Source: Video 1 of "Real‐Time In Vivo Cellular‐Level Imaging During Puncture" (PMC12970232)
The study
The authors built a microendoscope needle (AIM needle), a 125 µm multimode fibre inside a 25-gauge biopsy needle, and use it to image organs of living, anaesthetised mice during puncture. They compare normal lung with lung tumours grown from Lewis lung carcinoma cells injected into the tail vein.

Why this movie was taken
It is a screen recording of a neural network classifier (ResNet50-based) run on existing lung puncture images, so it is not one continuous live recording. Images come from mice injected with indocyanine green, a dye mainly within blood vessels during circulation; excitation is 785 nm. Images are denoised and pseudocoloured, with brighter colours for stronger fluorescence. The circular edge is the fibre's imaging boundary; the field is roughly a hundred micrometres across, with no scale bar. A single window shows the images; its title bar reads "normal" or "tumor". Green text gives a time in ms and the predicted class. The time is apparently a program clock, not biological time; whether it restarts between image sets is unsure. Desktop and code may show through.

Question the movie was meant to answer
Can the classifier label each lung image as normal or tumour as it is displayed, and how do the images differ?

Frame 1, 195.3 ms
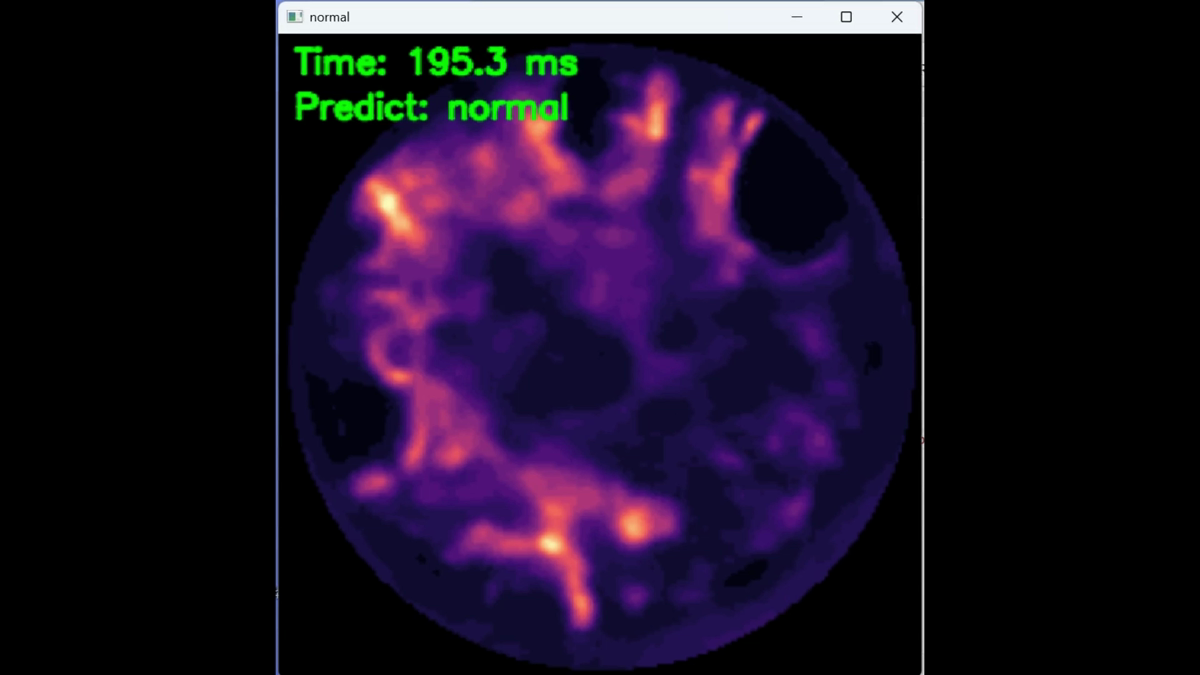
The living mouse lung is built to spread blood thinly around air: alveoli are separated by septa only a few micrometres thick, and a dense capillary mesh in those septa brings red cells and plasma within a micron or so of the gas. Indocyanine green binds plasma proteins, chiefly albumin, so it mainly traces the perfused blood space, while air-filled lumens stay unlabelled. Lewis lung carcinoma cells injected into the tail vein lodge in lung vessels and can grow into nodules that, in general, fill airspaces and distort the vessels. The classifier is being asked whether that difference in architecture is recognisable in single puncture images.

Here the tissue looks like open, perfused lung, and the prediction of normal matches the window's label. Dye fills branching segments, including a forked vessel and a small loop that is probably one mesh of septal capillaries. These border sharply dark, rounded spaces, most clearly an oval one edged by labelled tissue, which are probably alveolar airspaces. The brightest spots probably mark thicker blood columns or vessels running toward the fibre. The dimmer central regions are ambiguous: they could be airspace, poorly perfused septa or tissue beyond good focus. One still image cannot show flow or breathing.

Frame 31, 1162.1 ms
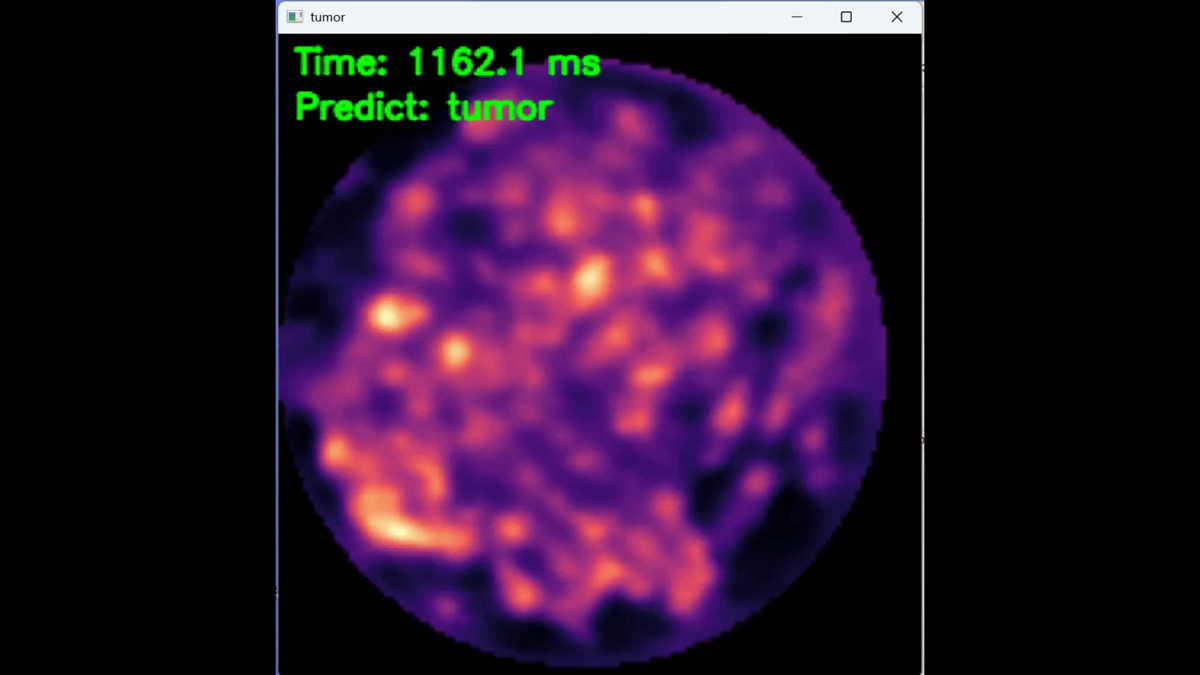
The lung did not turn cancerous here: the display switched from the normal tissue, unchanged until then, to one tumour image and then to this second one, so these are different fields of tissue. Both are labelled and predicted as tumour.

In these tumour fields, solid tissue seems to have replaced much of the open alveolar layout. The first shows broad, branching dye-filled bands, probably vessels, beside a dimmer area. The second is packed with short, rounded patches in a hazy background, with a thick curved segment near one margin. Large dark spaces survive mainly at its edges and may be remaining airspace or unperfused tissue.

Tumour vessels are often tortuous and leaky, letting albumin-bound dye seep into the interstitium, which could produce the haze; out-of-focus light could too. The patches might be vessel cross-sections, pooled dye or cells that took it up. Brightness may be scaled per image, so architecture is the safer comparison.

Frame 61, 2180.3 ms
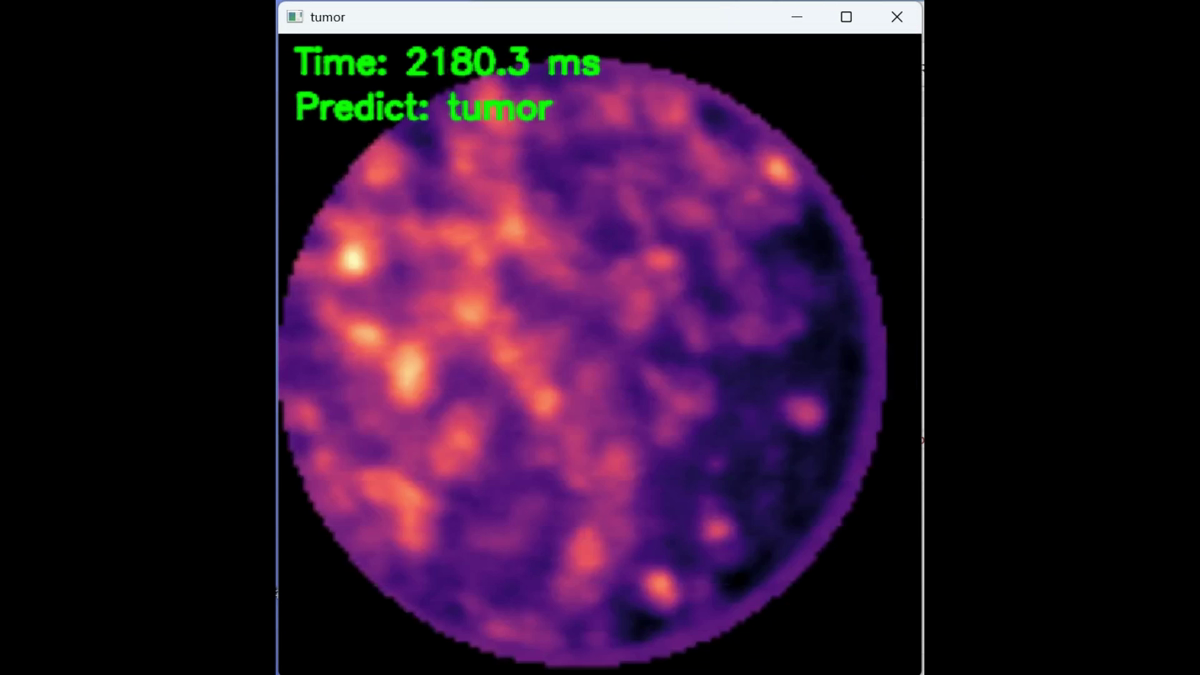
The interval steps between separate tissues: the spotted tumour field stays unchanged, then a normal lung field follows, then a patchy tumour field. The window title turned to normal briefly while the old tumour image and its tumour prediction remained, probably a display lag rather than a misclassification.

The normal field gives the clearest alveolar architecture so far. Thin, curved dye-filled septa enclose dark airspaces, one a large oval about a third to nearly half of the field across, within the range measured for alveoli in live mice, 58 ± 14 µm (PMC4348649). Brightness gathers where walls meet, probably because corner vessels or more capillary depth lie there.

The tumour field, predicted tumour, is probably the first tumour site again. Its whole pattern of bands and spots has moved about 4.6 µm as one piece, if the field is about 100 µm, while the fibre boundary stays put, so tissue probably slid past the fibre between the two images through breathing or needle movement. It lacks the continuous walls of the normal field. Irregular bands and rounded patches sit in diffuse signal on one side, while the other is dim with isolated spots, perhaps vessel cross-sections or dye-laden cells. Because the dim side moves with the tissue, patchy perfusion or leakage suits that asymmetry better than uneven fibre contact.

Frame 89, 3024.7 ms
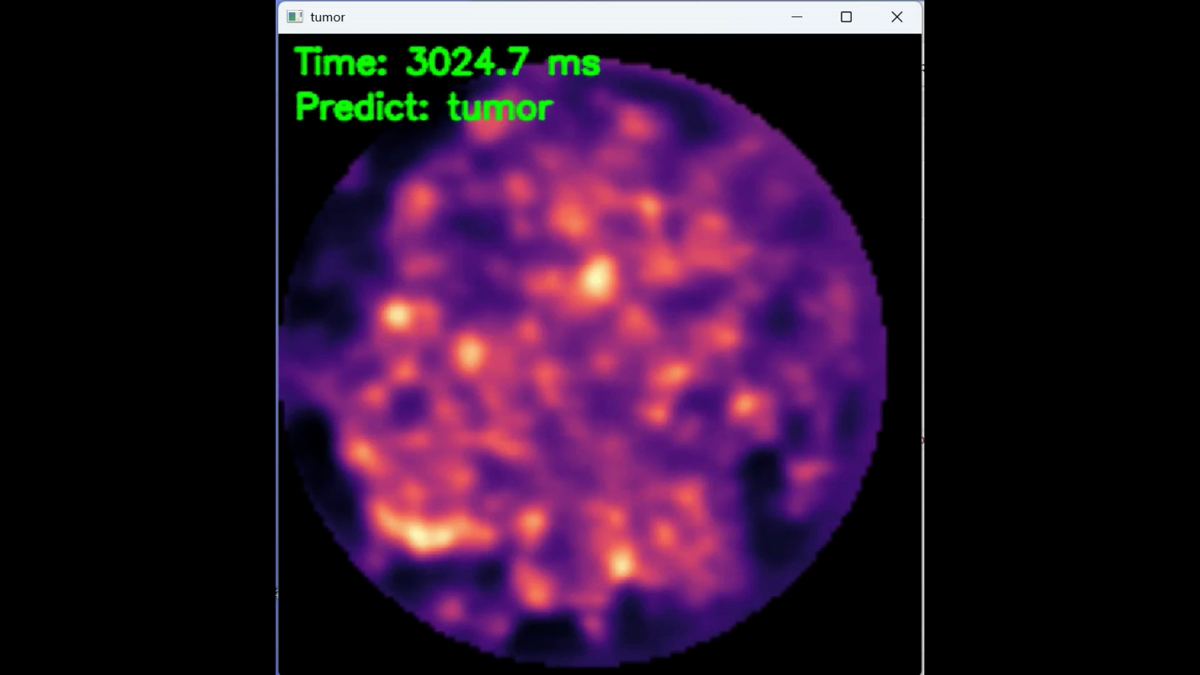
The two tumour fields differ in how the dye is laid out, but neither shows the tumour changing while it is displayed. The patchy field held still, then gave way to this one, predicted tumour throughout. A perfused, breathing lung would normally show some blood flow or motion over such times, so the stillness reflects displayed stills, not stalled circulation.

Here, dye sits in many separate spots in hazy tissue, most roughly 5-8 µm wide if the field is about 100 µm across. That suits capillaries cut across, but also small dye-laden cells. The thicker curved band near the margin is probably a vessel running along the image plane. Small dark gaps among the spots are well below mouse alveolar size, so they are more likely unlabelled tumour cells or unperfused tissue than open alveoli; the larger marginal voids remain ambiguous.

This is probably the same site as the second tumour field described earlier, but not the same image. The brightest spots and the marginal band recur about 3 µm away, whereas streak-like bands between dark gaps near the opposite margin have gone. Tissue moving along the fibre face and through focus would do this. The field is still not independent evidence for the classifier.

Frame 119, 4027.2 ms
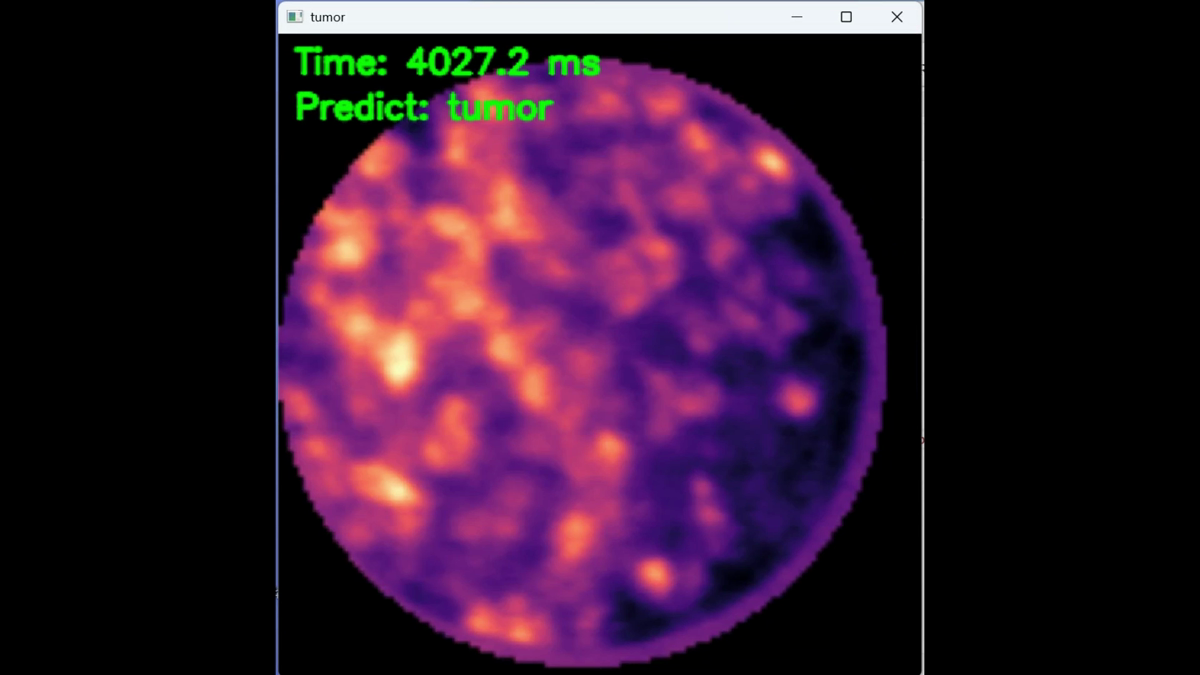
The same normal and tumour sites return here in slightly different states, so the tissue had moved relative to the fibre between images. The display goes from the spotted tumour field to a normal field and then to this tumour field, each predicted to match its label. Both are probably earlier sites rather than new ones, so they add little independent evidence.

The normal lung keeps air and blood close but separate: the septum around the large oval airspace is only about 3-5 µm wide if the field is about 100 µm, which suits a single capillary layer. Compared with its first view, the oval keeps its place, but the dark pocket beneath it is now partly crossed by a thin strand and the bright wall corner spreads, probably from a small change in depth or inflation. A short dye-filled branch beside the oval ends in dark space, perhaps a free septal edge at an alveolar mouth or a wall leaving focus.

The tumour's patchy layout has slid about 2.5 µm further as one piece. Beaded bands join some patches, suggesting that several are parts of tortuous vessels crossing the focal plane rather than separate dye-laden cells. No comparable thin wall encloses the dim side, so it need not be airspace. The even rim there does not move with the tissue, so it is probably fibre-edge background, not a vessel.

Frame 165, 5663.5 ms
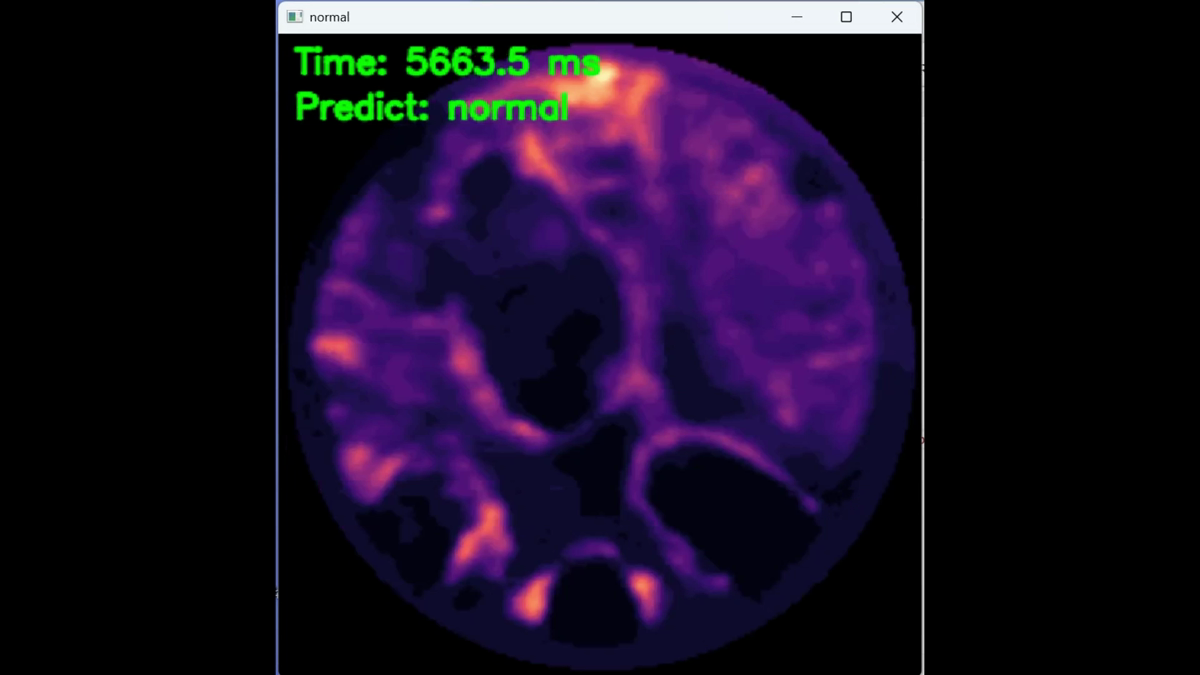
The normal lung shows the same alveolar neighbourhood in two slightly different states. Between the two views, the walls of the large oval airspace shift by only about 2 µm, if the field is about 100 µm, but the neighbouring airspace gains a rounder, more continuous rim, and a dye-filled corner below it shrinks. Breathing or heartbeat probably moved these thin septa through the focal plane; fibre pressure or capillary refilling could also contribute, and their true order is unknown. The broad, mottled area beside the oval is probably a septum seen face-on, its capillary mesh blurred into a sheet, while the thin rims are walls seen edge-on.

The patchy tumour field also returns displaced: its beaded chain and dim side persist about 4.6 µm from their last position, along the same line as before, so the tissue slid past the fibre largely as a block. Individual spots also change in brightness, consistent with shifting blood or focus. Different frames from one site are not independent tests. The intervening spotted tumour field stays still while shown. Predictions match their labels.

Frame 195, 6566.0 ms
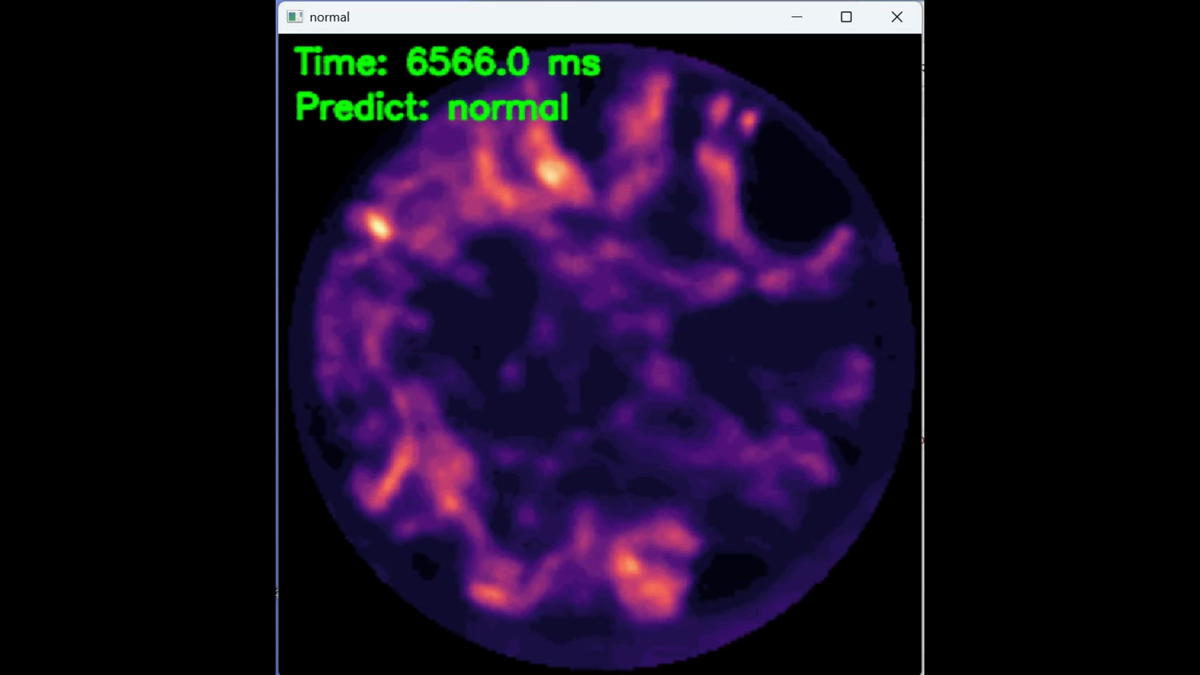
The normal lung shows a second arrangement of the same air-blood barrier. The alveolar neighbourhood with the large oval airspace stays still, then gives way to a field that is probably the first normal site again. A dark oval airspace, the paired segments beside it and the bright upper segments recur, but the forked vessel and small loop seen before are gone and a dye-filled wall now runs below the oval. Tissue moving through focus, or capillaries filling differently, could make that change. Both are predicted normal.

Here the septal capillaries appear as short, thick segments rather than long thin rims. Those around the dark oval airspace are roughly 5-6 µm wide if the field is about 100 µm, near capillary calibre. Breaks along that rim probably mark capillaries leaving focus, or blood cells displacing labelled plasma; a still cannot separate these.

The dim centre carries a faint network, which could be a deeper alveolar wall seen across air, or poorly perfused septa. Since normal septa also look beaded and interrupted here, broken walls or patchy dye alone do not indicate tumour.

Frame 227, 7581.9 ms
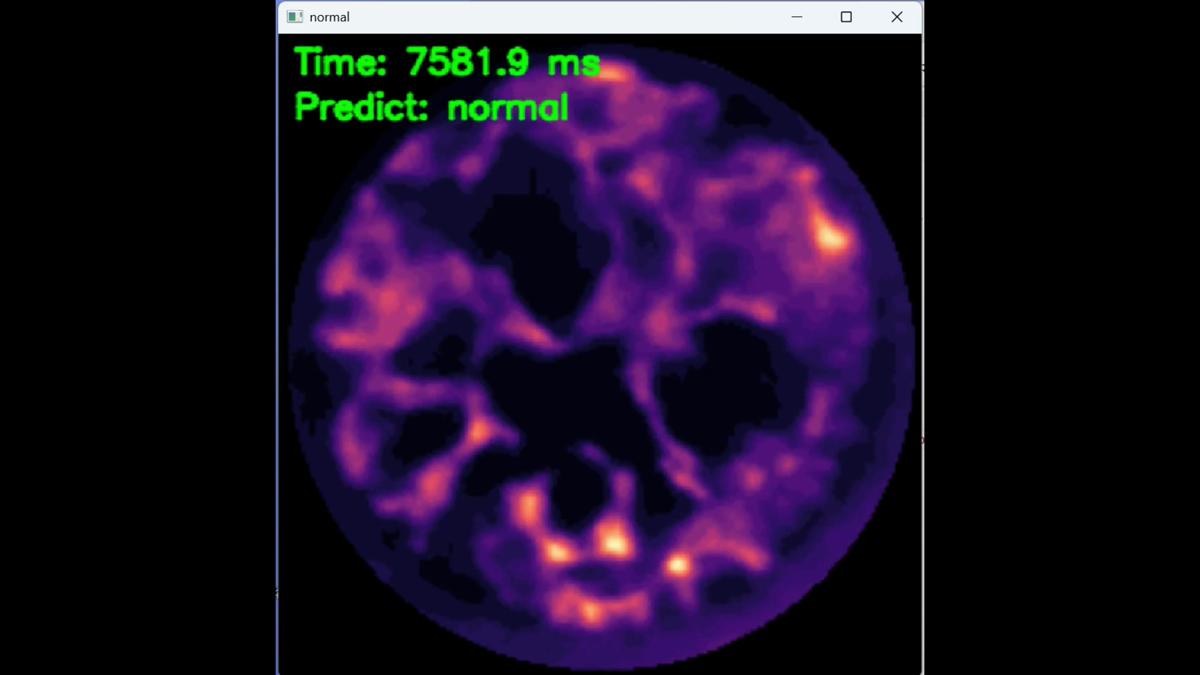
The normal lung now shows several neighbouring airspaces sharing their walls, which lets one sheet of capillaries exchange gas with air on both sides. A thin dye-filled septum, roughly 3-4 µm wide if the field is about 100 µm, runs down between the central airspace and a rounder neighbour and ends in the dark. The central space runs into smaller pockets between other short wall tips. These tips may be free septal edges around alveolar mouths, making it perhaps an alveolar duct or sac, though walls leaving focus could look the same. Airspaces about 20-25 µm across are small beside the 58 ± 14 µm reported for alveoli in live mice (PMC4348649), perhaps from off-centre cuts, partial deflation or needle compression.

This may be the large-oval neighbourhood again, much altered: a small round airspace flanked by bright, dye-filled corners, a forked wall above it and a rounder airspace beside that wall recur in similar relative positions. The patchy tumour view shown before it repeats one already displayed and again lacks such a connected framework around large voids, a stronger contrast than beading or broken walls. Both stills stay unchanged while displayed, and their predictions match their labels.

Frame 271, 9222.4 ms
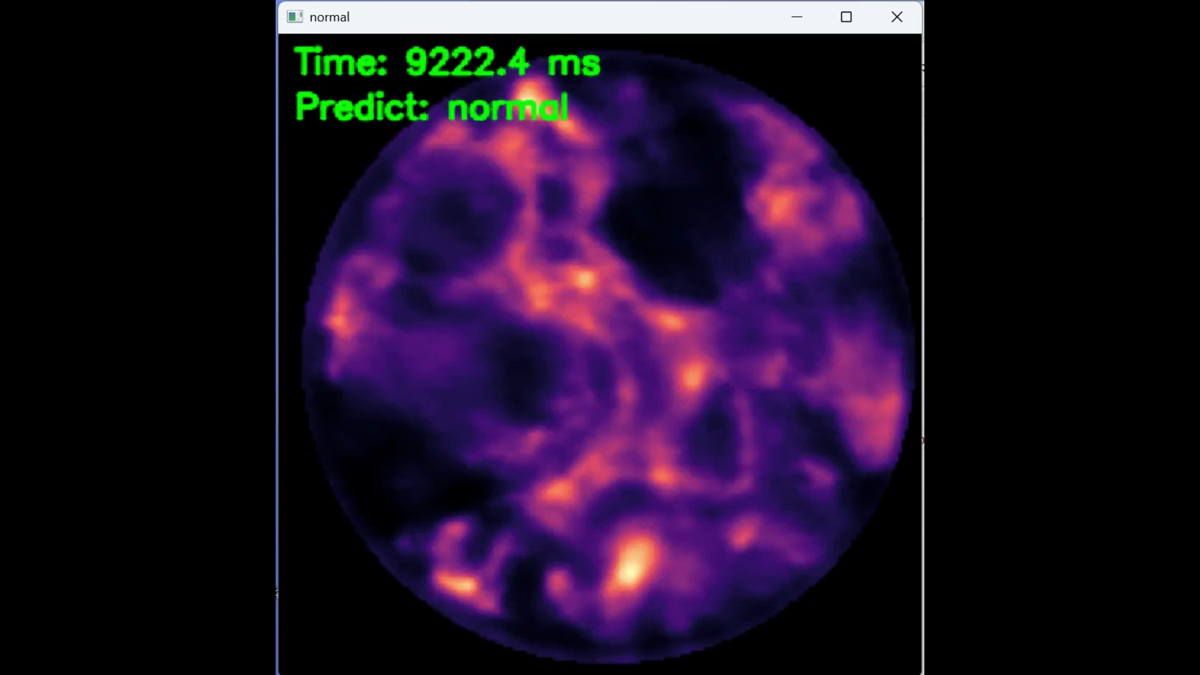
The normal lung here probably shows a septum partly face-on, where capillaries join into a mesh that spreads blood over the gas-exchange surface. Between a dark airspace and a dimmer rounded one, dye-filled segments about 3-4 µm wide enclose small gaps of roughly 5-7 µm, if the field is about 100 µm. These gaps are too small for alveoli and suit the unlabelled tissue between capillaries. The haze in the dimmer space may come from a wall beneath it. This is a normal field not described before.

The tumour fields before it vary. The patchy site returns as an image already shown, followed by a field with bands about 10 µm wide, thicker than normal capillaries, suggesting dilated vessels or leaked dye. The next tumour field is probably that banded site again in another state: the bright upper patch, the two thick bands and the spots along one margin recur, but the diffuse signal between them is gone and a dark void near 25 µm has opened, bordered by separate spots. A move through focus onto leftover airspace or unperfused tumour could do this. Large voids therefore do not themselves mark normal lung; their connected capillary borders are more telling. All predictions match their labels.

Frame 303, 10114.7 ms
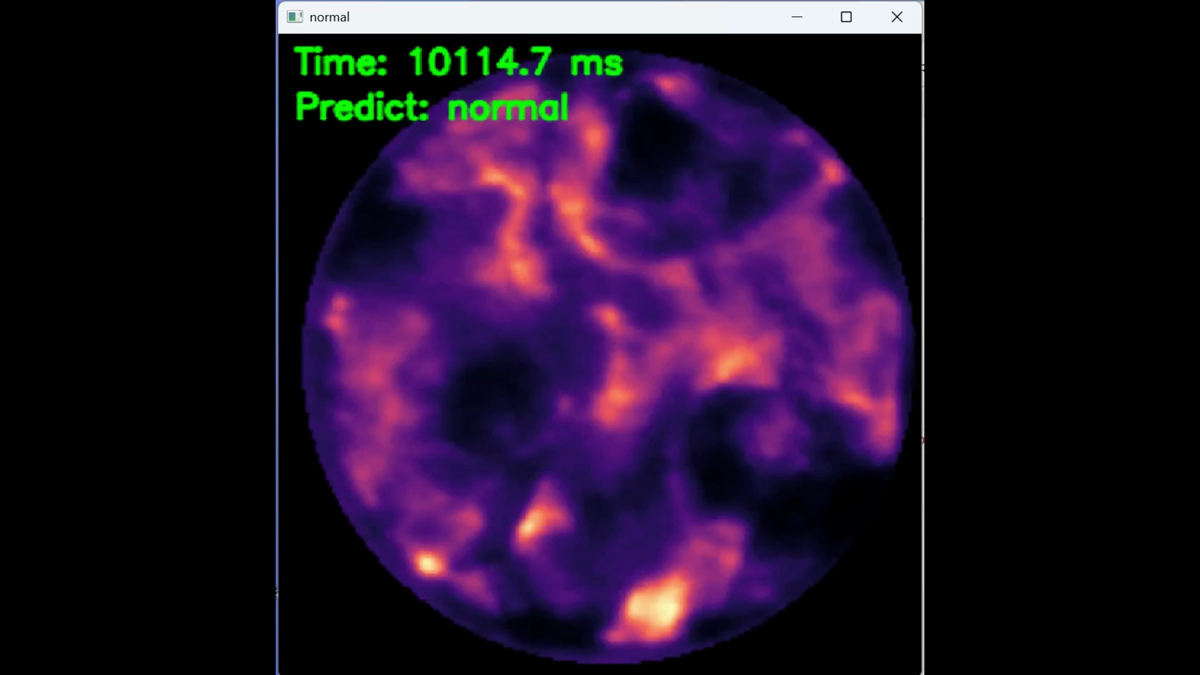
The normal lung appears as three separate fields in turn, showing how differently one thin-walled architecture can look depending on the cut. The face-on mesh holds still, then the thin-walled site with connected airspaces returns about 4 µm displaced, if the field is about 100 µm, with its small round airspace ringed more completely. Its flat, stepped background, like that of the earlier view, suggests heavier processing than in the smoother normal fields, so its blacker spaces need not mean more air.

The current field, which does not clearly match any earlier one, carries denser dye. Two winding segments, about 4-5 µm wide, fit septal capillaries; one continues as a curved rim beneath a rounded, dim space, probably an alveolus. Broad mottled areas are probably septa tilted or face-on. The roughly 10 µm bright patch near the margin could be a corner vessel or overlapping capillaries.

The dark space beside the centre has only a hazy border, so haze, thick patches and missing crisp rims can all occur in normal lung, weakening my earlier tumour cues. Predictions remain normal, matching the label.

